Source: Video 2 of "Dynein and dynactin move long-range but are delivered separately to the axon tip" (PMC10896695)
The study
The authors use human stem cells that become excitatory cortical neurons (iNeurons) when NGN2 is induced by doxycycline. They tag dynein and its partner proteins at their own genes and image them live in axons grown in microfluidic devices, to study how the dynein machinery behaves in axonal transport.

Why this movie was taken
It is part of checking what the fluorescent dynein spots represent. The cells are iNeurons from human embryonic stem cells, 21–23 days after induction, with a HaloTag on both copies of the dynein heavy chain gene (Halo-DYNC1H1). The axonal compartment was labelled with 1 nM JFX 554 HaloTag dye, left overnight, then treated with 0.5 µM N-ethyl maleimide (NEM), used because it traps motors on microtubules. Single panel, one channel; orange-yellow signal is dye-labelled dynein, brighter meaning more signal. HILO imaging under continuous laser illumination for photobleaching analysis, 30 frames per second with 30 ms exposure; playback 60 frames per second. The file may repeat frames, and no clock is printed. Scale bar 10 µm.

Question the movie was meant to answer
Are the labelled dynein spots isolated molecules or clusters, judged from each spot's brightness over time?

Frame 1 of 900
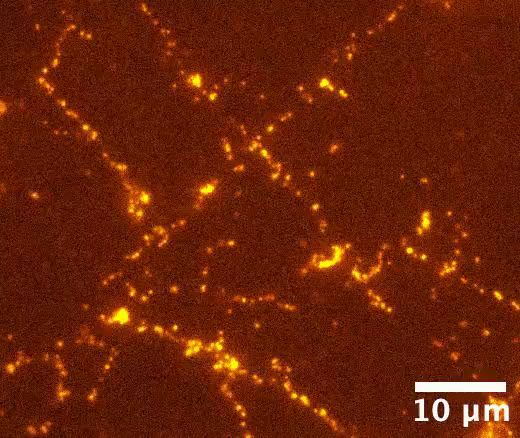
Dynein is the main motor that carries cargo back along axons toward the cell body, walking toward microtubule minus ends with its partner dynactin and a cargo adaptor. Each dynein contains two heavy chains, which hydrolyse ATP and grip the microtubule. Because both DYNC1H1 gene copies carry HaloTag, one complex can hold up to two dyes, and a dynactin that recruits two dyneins could hold four. NEM modifies cysteines and, by blocking the motor cycle, should lock dynein on its track, so each spot can be followed in place. Under continuous illumination each dye goes dark abruptly: a spot with one or two dyes should vanish in one or two steps, a cluster in many steps or a smooth decay. Unlabelled heavy chains go uncounted, so steps give a minimum.

At the start, before most bleaching, dynein is strung as discrete puncta along thin, winding, crossing paths that must be axons. Spot brightness already varies widely: many puncta are faint and near the resolution limit, while clumps about 1–4 µm long sit along or between the strings. These clumps are probably many dyneins packed into swellings or axon crossings, though closely spaced spots could also blur together. One frame cannot show whether the motors are immobile.

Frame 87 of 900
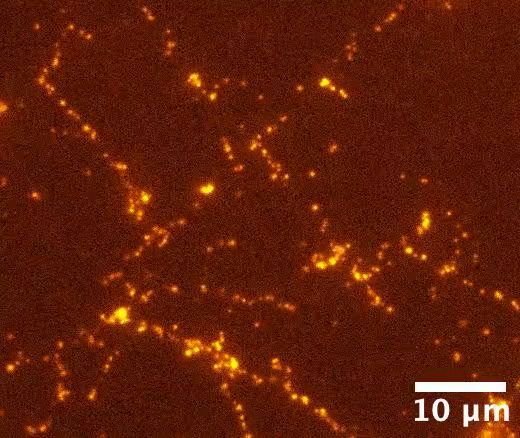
Most labelled dynein stays put while its dyes bleach. Over roughly 3 s (if no frames are repeated), most surviving puncta keep their places along the axons, whereas a motor moving at about 1 µm/s would have gone some 3 µm. This fits NEM locking motors onto microtubules, although without an untreated axon in view it could also be dynein that was already stationary. Trapping is not complete: on the axon entering at the upper left, puncta slide back and forth over 1–2 µm, probably by sliding or diffusing along the axon while loosely held.

Several faint puncta have gone from the strings, including one on the axon leading down to the large central clump, which goes dark about 2 s in and leaves a gap that neighbours do not fill. Such an abrupt, lasting loss in place points to bleaching, with detachment as the alternative. The clump has dimmed and separated into distinct puncta, so at least part of it was closely spaced dynein blurred together rather than one dense aggregate. Other bright clumps persist, as expected where many dyes share a small area.

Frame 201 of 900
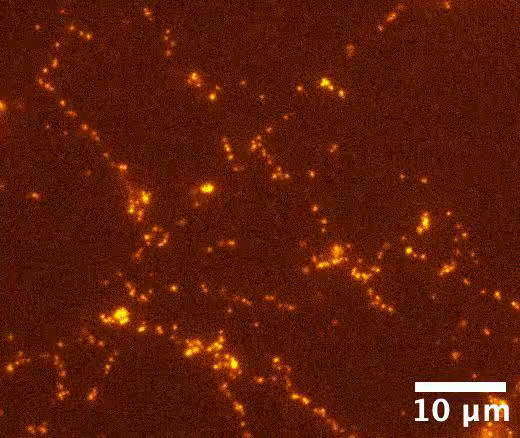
Most labelled dynein remains held in place and keeps losing signal over about another 4 s (if no frames repeat), which strengthens the case for motors trapped on their tracks. A minority is not held. On the right-hand axon one punctum slides about 1 µm away from the bright group and joins a neighbour, and on the upper-left axon another wanders to and fro. The wandering reverses direction, so it looks like loose sliding or diffusion along the axon rather than motor walking.

Loss is patchy. Puncta have faded from the axon between the small ring of spots and the isolated bright clump, and from a short stretch above the large clump at the left-hand axon junction, while neighbours persist. Independent bleaching of a few dyes per spot would produce this, because each dye's survival time is random; a faint spot that lasts may therefore still carry a single dye. Between the ring and the isolated clump, one punctum goes dark in a single drop while the next one loses only part of its signal and stays lit. The central clump dims gradually, as a summed population of dyes should, and now resolves further into separate spots. The junction clump and the isolated clump still look bright, probably because they hold more dye, but display saturation could hide early dimming there.

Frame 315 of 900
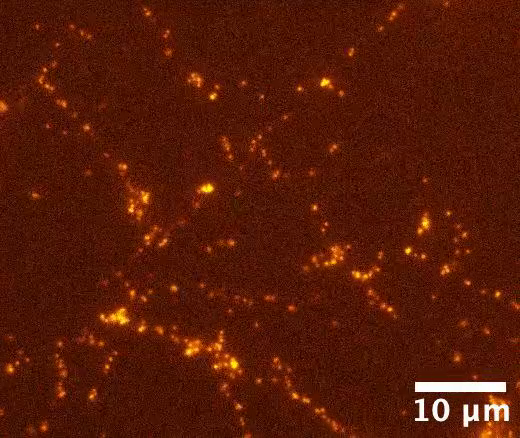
Not all of the dynein is trapped, and in this interval a mobile minority shows itself while most puncta still bleach in place. Faint signal streaks back and forth along the axon between the isolated bright clump and the small ring for about a second, changing its extent from frame to frame. From above the left-hand junction, another faint punctum appears to cross nearly 7 µm in about half a second, far faster than dynein walks. On the right, a punctum hops more than 1 µm toward the vertical string and later returns. Reversals and such speeds suggest diffusion along the axon by dynein that is unbound or only weakly held, rather than motor stepping.

Bleaching now reaches the denser groups as well as the sparse strings. The large clump at the left-hand junction, still compact before, has dimmed at its core and broken into separate spots, so it too is at least partly several nearby dynein spots blurred together. The central clump keeps thinning gradually, as expected when many dyes go dark independently, while the isolated clump barely changes at its peak, probably because it holds more dye or its display is saturated. Along the long upper-left axon, faint puncta have gone from the stretch above the swelling, while brighter neighbours remain in place.

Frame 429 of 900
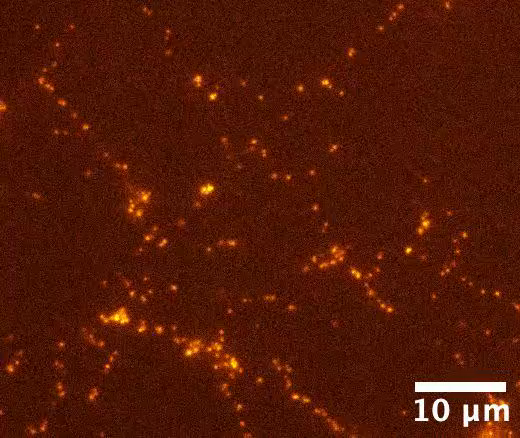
Dynein signal keeps falling by bleaching, and the remaining dense groups are resolving too. The isolated clump that barely changed before now shows two lobes, so it holds at least two closely spaced dynein sources, partly hidden earlier by blur or display saturation. On the axon between it and the left-hand junction the streaking signal has gone after its first fraction of a second, but two fixed puncta stay lit. Several weak puncta on the central string have faded.

On the right, a bright dynein spot persists while two neighbours drop almost together, each within about 0.1 s. One goes to background; the other loses about half its signal and holds the rest steadily. Abrupt drops of this kind, one ending a spot and one leaving an in-place remainder, are what one or a few dyes per spot predict. Detachment of a whole complex could explain the first but not easily the second unless two complexes overlapped.

Trapping is incomplete: at the lower end of the central string, a faint punctum repeatedly parts from its neighbour and, late in the interval, slides more than 1 µm toward the arc of spots in under a second. Because it also turns back, loose sliding along the axon is likelier than directed transport. Most other dynein stays within its local area.

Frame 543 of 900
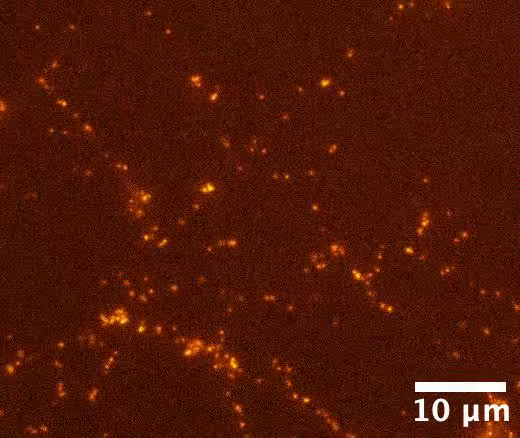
Most dynein stays trapped while bleaching thins its signal further over roughly another 4 s. On the rightmost axon, two adjacent puncta drop to near background while neighbours stay in place, and the group at the upper end of the central string loses intermediate spots. The left-hand junction group, still partly merged, now shows a row of separate spots, strengthening the view that it contains several nearby dynein sources. The left swelling also dims, but leaves haze that could be unbound or out-of-focus dynein.

At the lower end of the central string, a faint punctum again slides more than 1 µm from its neighbour to the base of the arc, taking about a second, then partly returns. The repeated shuttling shows a real mobile dynein rather than unequal fading of fixed spots, and its reversals argue against steady transport.

Not every change is loss. In the sparse area above the long lower axon, a dim punctum brightens abruptly, stays bright for about a second and then goes dark in one drop. Nearby, another punctum switches on within about 0.1 s and remains lit for the rest of the interval. At the top of the upper-left axon, a steady punctum goes fully dark in one drop. Dye leaving or entering a dark state would explain such switching, with newly arrived dynein an alternative for the second spot; either complicates step counting.

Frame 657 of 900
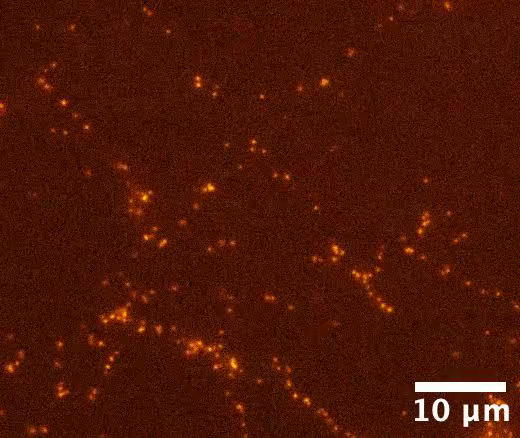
Bleaching is now reducing dynein spots to dim, similar units. In the short row of puncta between the left swelling and the central string, the brightest drops within about a second to roughly its two neighbours' level, then persists in place. Partial loss with a surviving remainder is expected when one of a few dyes goes dark, and detachment of a single complex would not leave one. The matching brightness suggests similar, small dye numbers, though not necessarily one each, and two dyneins closer than the resolution limit could look the same.

Above them, one of two neighbouring bright groups falls to a faint punctum within about a second, while the other resolves into two spots. A punctum near the top of the central string persists, then nearly vanishes late. The isolated clump loses signal mainly from one lobe, and haze around the left swelling continues to fade, so much of it was bleachable dye.

Some losses reverse. In the upper central string, a punctum drops in stages, fades almost completely, and about 1.5 s later is back at its old place and brightness; at the top of the upper-left axon, another that had been dark for nearly 4 s returns at its former level. Recovery at the same site fits dye blinking better than new arrival. In the sparse area above the long lower axon, a faint punctum meanwhile wanders over 1 µm, so a few dyneins remain mobile.

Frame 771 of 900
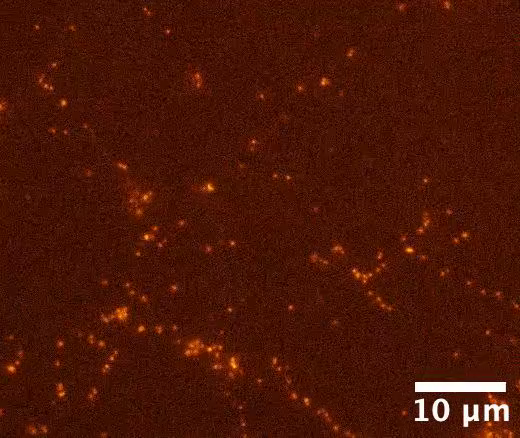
Bleaching is now ending individual dynein spots, often through the loss of one small unit at a time. In the sparse area above the long lower axon, two puncta about 0.6 µm apart stay paired for over a second. One then goes dark within about 0.1 s, and the other lasts another 1.6 s in place before it too drops abruptly. In the row of three dim puncta beside the left swelling, the middle one falls just as sharply, but to a faint flickering remainder, while its neighbours hold their positions and stay lit. It therefore probably carried more than one dye, or one dye in a new, dimmer state. Such abrupt, independent endings suggest very few dyes per spot, though detachment remains possible.

Denser groups fade more gradually: the lower oblique end of the central string weakens spot by spot, and its upper group shrinks. The left swelling keeps only about a third of its original haze, which has been declining since the start, as bleaching of unresolved dynein would produce.

Most surviving puncta stay fixed, consistent with NEM trapping, but a faint punctum in the sparse area slides about 1 µm along its path before it is lost, and signal near the left-hand junction still shifts between frames. Neither makes a sustained directed run.

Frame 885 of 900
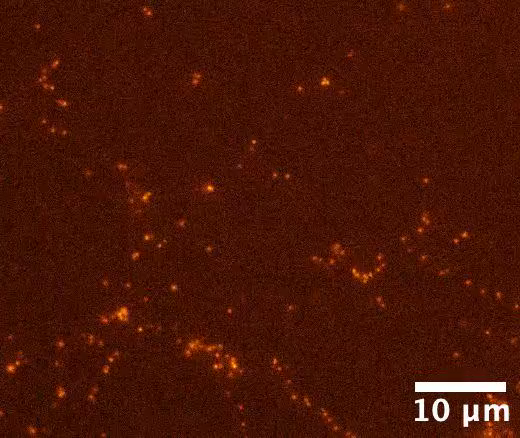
One dynein at the left-hand junction is clearly not trapped. A faint punctum leaves the junction group, travels about 2.5 µm up the branching axon and returns, then repeats the trip, each leg taking roughly 0.5–1.5 s. The fastest legs approach 4 µm/s and run both ways, so this is not simple minus-end walking; diffusion of a weakly held complex, or motion of a carrier to which it is attached, could produce it. Most other dynein keeps its place, still consistent with NEM trapping.

Bleaching continues in small units. On the right-hand axon, a bright isolated spot loses signal in two abrupt drops about a second apart, leaving a faint remainder. In the row of three puncta linking the two densest lower groups, the brightest drops within about 0.6 s and then plateaus, while its two neighbours fade later. A spot at the base of the left swelling disappears within about 0.6 s. Drops with a surviving remainder favour a few dyes per spot over large clusters.

The swelling's haze keeps fading gradually, so much of it was bleachable dye, and resolved spots now stand out. Dense groups still outlast isolated puncta, as many nearby dyneins would. A punctum on the upper central axon switches on, stays steady for about 2 s and goes dark as abruptly; dye blinking is likely, with brief arrival an alternative.

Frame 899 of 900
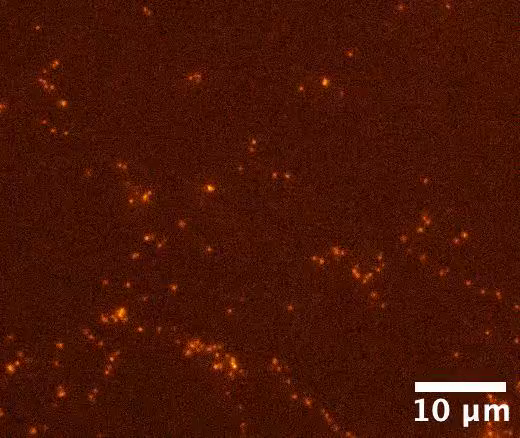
Most trapped dynein barely changes over this last half second, too short for much bleaching. Puncta keep their order along the axons, and none makes a sustained directed run. The exception lies at the lower end of the central string, just below the arc of spots: one of two faint puncta jumps by somewhat under 1 µm toward the arc within about 0.1 s, while its partner stays put. This is the same kind of abrupt, local movement seen there before, as expected of dynein that is loosely held rather than locked.

Roughly half as many puncta can be resolved as at the start, and those left still carry working dye, so their bleaching records are incomplete and their final steps were never seen. Faint spots near the left-hand junction flicker from frame to frame, probably from noise and small movements. Fixed puncta elsewhere keep their focus and position, so refocusing is unlikely to account for most of the abrupt, lasting losses, although dye blinking accounts for some temporary ones.

Taken together, clumps resolving into puncta and isolated spots ending in one or a few abrupt drops favour small numbers of labelled dyneins per isolated spot, with denser groups formed by crowding. Overlapping spots and the unlabelled fraction still limit the exact number.

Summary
Dynein normally carries cargo toward microtubule minus ends, which in axons means toward the cell body. Here NEM should lock it on its tracks, so that each Halo-tagged complex loses its dyes in place. The times assume 30 frames per second with no repeated frames.

At 0 s, dynein forms discrete puncta strung along crossing axons, plus brighter groups about 1–4 µm long. By about 7 s, many weak puncta have faded while neighbours persist, and the central clump has begun to resolve into separate spots. By about 18 s the axons are sparsely marked and the left-hand junction group shows several spots. Throughout, isolated puncta end in abrupt drops, usually within about 0.1 s, and some go dark for seconds and return. The haze in the left swelling fades steadily from the start, to about a quarter by 28 s.

At 30 s roughly half as many puncta can be resolved as at the start. Most dynein is immobile: about 87% of puncta still have a spot within 0.25 µm one second later. In the study's Video 1, whose title mentions no NEM, the figure is about 43% and puncta wander along axons. That supports trapping, although dye, field and image quality differ. Trapping is incomplete: a minority slides or diffuses over 1–7 µm, reversing direction.

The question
Largely answered for isolated spots, which behave as one or a few labelled molecules rather than large clusters. Of 67 isolated spots that went dark, 57 made their last drop within about 0.13 s. In 47 of the 67, the starting brightness was no more than about two and a half times that last drop, so most began with roughly one or two dyes. The rest began brighter, and many other spots were still lit at the end. Frames 1, 201 and 543 show large clumps resolving into puncta, so much of the apparent clustering is several dyneins crowded closer than blur allows.

The movie cannot separate one dynein from two, because each holds up to two dyes, and 1 nM dye may leave many heavy chains unlabelled. Display brightness is not strictly proportional to signal, drop sizes vary, and overlap, blinking and incomplete bleaching also limit counting. Raw intensity traces with a single-dye calibration are needed.

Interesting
1. A minority of dynein escapes trapping. Near the left-hand junction a faint punctum shuttles about 2.5 µm out and back (frames 778–880), the fastest legs near 4 µm/s in both directions, and another appears to cross nearly 7 µm in half a second (frames 247–261). This could be dynein diffusing along the axon, weakly microtubule-bound dynein, or dynein riding a moving membrane. I am confident of the movement, not the cause. Test: a dose series of NEM, and co-imaging of microtubules, membrane and dynactin.

2. Some signal returns at the same site. At the top of the upper-left axon a punctum goes dark near frame 455 and returns near 569 at the same brightness; on the upper central axon another switches on twice (near frames 389 and 783). Dye blinking is likeliest; dynein rebinding at a favoured site is possible. Confidence is high in the return, moderate in the cause. Test: fixed axons, which rule out binding, and two-colour Halo labelling.

3. Dynein is unevenly distributed. Dense groups at the left-hand junction and along the lower axon outlast sparse stretches (frames 1–899). They could be presynaptic sites, swellings with stalled cargo, or simply crossing axons. I am confident of the unevenness, not the cause. Test: co-image microtubules, synaptic and endolysosomal markers, with and without NEM.

